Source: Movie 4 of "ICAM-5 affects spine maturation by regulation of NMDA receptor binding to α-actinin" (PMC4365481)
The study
The authors use cultured mouse neurons to ask how ICAM-5, an adhesion molecule of dendrites whose cytoplasmic tail binds the actin-crosslinking protein α-actinin, relates to NMDA receptors and to dendritic spines and filopodia.

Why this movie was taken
It is one of four live recordings of α-actinin, in wild-type and ICAM-5 knockout neurons, before and after NMDA. Hippocampal neurons from ICAM-5 knockout embryos were transfected at 11 days in vitro with α-actinin fused to the far-red protein mKATE and imaged the next day by confocal microscopy (63× objective, 37 °C). Grey level shows mKATE-α-actinin; single panel. Movie 4 covers 20 min of imaging, restarted 5 min after adding 20 µM NMDA (Movie 3: 10 min before NMDA). The file has 13 frames; frame interval and scale are not given.

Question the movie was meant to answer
How is α-actinin distributed in dendrites and their protrusions without ICAM-5, and does that distribution change during the recording?

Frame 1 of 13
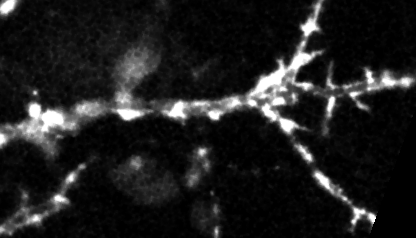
This is a dendrite of a young hippocampal neuron, at 12 days in vitro, when filopodia are still exploring and some are becoming spines. α-Actinin dimers crosslink actin filaments and tether membrane proteins to them. In other work, it binds both the ICAM-5 tail (PMC5743933) and the NMDA receptor's GluN1 subunit, where calcium-calmodulin competes with it. ICAM-5 normally promotes filopodia and slows their maturation into spines (PMC5743933). Here it is absent, so the recording asks where α-actinin settles without that anchor and whether it then moves. This is almost certainly Movie 3, the 10-minute recording made before NMDA, so the dendrite is at rest and each of the 13 frames follows the last by about 50 seconds.

α-Actinin is already unevenly distributed. It collects in dense patches along the shaft margins, in stubby bulges and around the branch point where the dendrite divides, while intervening shaft holds much less. These patches probably mark crosslinked cortical actin, some at spine precursors. Slender filopodia still project from the distal branches, and α-actinin extends into them; one is strongly labelled near its base and fades toward its tip. Without a volume marker, thickness contributes to brightness, and saturation hides differences among the densest patches.

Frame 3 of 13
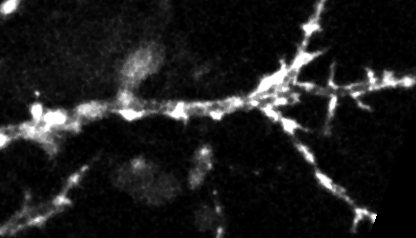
The dendrite is holding its α-actinin in place: the dense patches along the shaft, the clusters at the branch point and the bulge-like protrusions are the same ones as before, after allowing for a slight shift of the whole field. This interval is about 1.7 minutes. In other systems α-actinin is a dynamic crosslinker that keeps binding and releasing actin, so a patch that lasts probably reflects a persistent actin scaffold or membrane anchor whose occupants are replaced. ICAM-5 cannot be that anchor here; β-integrins, GluN1 (both known α-actinin partners, PMC4090192) or crosslinked actin itself are candidates.

The filopodia on the side branch also keep their positions and approximate lengths, with no clear outgrowth, retraction or conversion into spines. Small differences in shaft texture are no larger than focus could produce, so there is no sign yet of α-actinin redistributing.

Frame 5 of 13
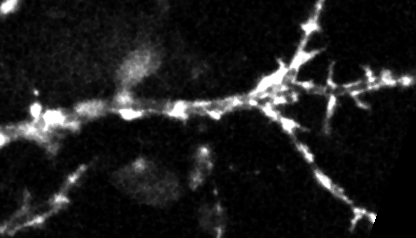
The dendrite is still keeping its α-actinin scaffold and its protrusions in place. The same patches persist along the shaft and at the branch point, and the side-branch filopodia show no net growth or retraction beyond slight bending or changes at their tips. The long filopodium keeps its α-actinin-rich base and faint tip, so any actin turnover inside it is probably close to balanced.

In the side branch and parts of the main shaft, α-actinin lines the margins around a darker core. This supports a cortical actin pool surrounding an interior that is probably filled with microtubules and organelles. Small dark pockets within the branch-point lattice also persist and may be organelles or vacuoles that exclude the protein; those at the base of the upper branch blur together in the intervening frame and are less certain.

This is resting behaviour: before NMDA is added, the dendrite shows no beading or loss of protrusions, so the patchy pattern is its baseline without ICAM-5.

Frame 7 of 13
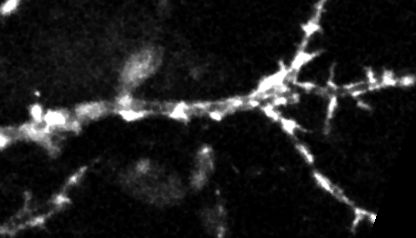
The dendrite still keeps its α-actinin in the same places, with only small fluctuations inside them. One patch on the shaft margin, just before the branch point, shortens by about a fifth over both steps. It was already almost this short one frame before the interval began, so it is fluctuating around a steady size: either crosslinked actin shifts slightly within it, or focus varies. α-Actinin is not moving to a new site.

The dark pockets at the base of the upper branch lose their separate outlines and largely merge into a smoother, dim area, as mobile organelles or a shifting actin meshwork might. Other pockets in the branch-point lattice remain.

The filopodia neither retract nor round up into spines. The short one under the side branch dims near its base, but its outer segment stays in place, so thinning or tilting is likelier than loss. Without ICAM-5, α-actinin remains patchy, with no net redistribution.

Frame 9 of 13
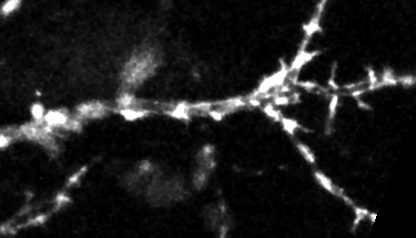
The dendrite still keeps its α-actinin at the same sites, and the changes are local. The shaft patch that had drawn in lengthens slightly again without moving, so that change was neither a step toward dispersal nor a lasting compaction. Within the branch-point lattice, small dark pockets stand out more clearly again between persistent dense patches. Either the meshwork and its enclosed organelles are shifting slightly, or the focal plane is.

The short filopodium under the side branch is again continuous with its base, which supports the earlier reading of thinning or tilting rather than loss. The long filopodium keeps its length and its base-rich α-actinin.

Near the end of the side branch, a bulge and the adjoining shaft become dimmer and narrower, mostly in the last step. α-Actinin may be leaving there, but a focus change could do the same. Without ICAM-5, there is still no dendrite-wide redistribution.

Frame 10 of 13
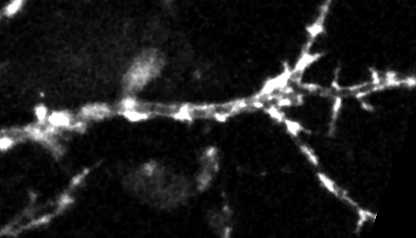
The dendrite gains α-actinin signal at one site while the rest of its scaffold holds. On the proximal shaft, opposite a dense margin patch and at the foot of a blurred body lying beside the dendrite, the signal jumps by about a quarter in this one step and begins to fill the dimmer strip between the two. α-Actinin could be accumulating on new cortical actin there, or the blurred structure could be settling into focus.

The thinnest structures fade together. The filopodium on the lower daughter branch, just past the branch point, looks about a quarter shorter as its faint tip disappears, while its dense base is unchanged; the tip of the thin process above the side branch and a small spot beyond the proximal spine-like bulb dim in the same step. Because these lie far apart and the whole field also shifts, a small focus change explains them better than tip actin disassembling in each. The long filopodium keeps its length.

The bulge and shaft near the end of the side branch brighten again, so their dimming was probably focus or a passing fluctuation. Beside the shaft patch before the branch point, a dark core shows more clearly between labelled margins, again consistent with cortical actin around an actin-poor interior.

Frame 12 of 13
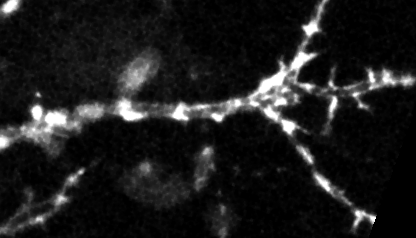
The proximal site that brightened now joins its neighbour: the dimmer strip between it and the dense patch on the opposite margin is filled in the first step, and α-actinin signal bridges the shaft through the second. Meanwhile the outer edge of the bright site draws in toward the patch. Either cortical actin is joining the two, or the foot of the blurred body is coming into focus over the patch.

Elsewhere the scaffold stays where it was. The filopodium on the lower daughter branch regains its faint tip over both steps and is nearly as long as before, with its base unchanged. The small spot beyond the proximal bulb recovers at the same time, which again favours focus over separate bouts of actin growth.

The long filopodium keeps its length, but its outer part swings slightly toward the branch point while its α-actinin-rich base stays put. A stiffer, crosslinked base carrying a more flexible tip would probably behave this way.

At the base of the upper branch, separate dark pockets are again discernible between labelled strands. Without ICAM-5, α-actinin shows no net shift between shaft and protrusions.

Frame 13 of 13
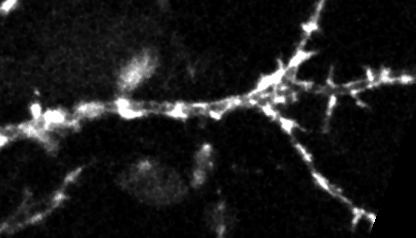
The dendrite ends the recording with its α-actinin scaffold essentially where it began: in the shaft-margin patches, the branch-point lattice and the bases of protrusions. On the proximal shaft, the bridge between the brightened site and its neighbouring patch persists, so that change has outlasted the flickers elsewhere.

The distal branches dim together in this last step, by about a tenth in the side branch, while the middle of the shaft hardly changes. The patch where the side branch leaves the branch point dims with them, the lower filopodium's tip fades again, and so does the spot beyond the proximal bulb. Such a regional change points to the distal dendrite leaving focus, not to α-actinin loss at each site. The long filopodium keeps its length, and no filopodium visibly becomes a spine. The pockets at the base of the upper branch blend into one smooth dim area again, so they probably reflect fluctuating actin strands, moving organelles or focus.

ICAM-5 is therefore not required for α-actinin to hold a patchy pattern for 10 minutes at rest; other anchors or crosslinked actin probably suffice. Comparison with the recordings after NMDA and in wild-type neurons is needed to show what NMDA and ICAM-5 change.

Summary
Α-Actinin crosslinks actin filaments and can tie them to membrane proteins, so its patches probably mark stable actin in the dendrite. In this ICAM-5-deficient neuron, it stays concentrated along shaft margins, at the branch point and at protrusion bases. The recording is almost certainly Movie 3, the 10 minutes before NMDA: it has 13 frames, and a 23-frame recording of the same dendrite continues from its last frame. Each step is therefore about 50 seconds.

The dendrite largely preserves this pattern from frame 1 to 13 (0–10 min), without beading or loss of protrusions. The clearest local change is on the proximal shaft, where α-actinin signal opposite one dense patch rises by about a quarter from frame 9 to 10 (~7–7.5 min), joins that patch by frame 11 (~8 min) and stays joined. Other changes are reversible: a shaft patch varies slightly in length, branch-point pockets merge and separate, and the lower-branch filopodium's tip fades at frames 10 and 13 but returns between them. A distant spot fades and returns in the same frames, so focus probably explains much of this. Constant exchange of α-actinin molecules could coexist with the stable pattern, but is not visible here.

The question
The movie answers for the resting state. Without ICAM-5, α-actinin is uneven: dense in shaft-margin patches, stubby protrusions and the branch-point lattice, and present in filopodia, where the long one has more near its base than at its tip (frames 1, 5, 9 and 13). Its overall distribution does not change, and no filopodium visibly becomes a spine. The clearest local exception is the brightening proximal site (frames 9–13).

This movie alone cannot isolate effects of ICAM-5 loss or NMDA. In the 20-minute recording after NMDA, the same dendrite keeps its main patches and protrusions, without obvious beading. The wild-type recordings show a different dendrite, too few and too saturated for a fair comparison. Saturation, drifting focus, a loss of about 11% of total signal (bleaching or focus) and the missing volume marker limit measurement.

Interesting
1. *Local patch joining.* The proximal site that brightens and joins its neighbour by frame 11 could be recruiting α-actinin to new cortical actin. Confidence is low, because it lies at the foot of a blurred body that becomes brighter and sits closer against the patch in the later recording of this dendrite, as a structure moving into focus would. Meanwhile a neighbouring dendrite fades, so focus is changing. Z-stacks with a volume marker would test this; photobleaching would measure exchange.

2. *Paired protrusions.* Two thin processes stay aligned on opposite sides of the side branch in every frame. They could share an actin-rich initiation site, or be one neurite crossing the dendrite. The alignment is clear; its cause is not. Three-dimensional imaging with a membrane marker and an axon marker would decide.

3. *Punctum beyond a bulb.* Near the proximal end of the shaft, a small α-actinin spot persists beyond a spine-like bulb. It dims in frames 10 and 13, together with the lower filopodium's tip, so the dimming is probably focus. It could be a thin extension from a spine head, or a separate fragment. Confidence is low. Super-resolution membrane imaging with pre- and postsynaptic markers would show whether it is connected and synaptic.

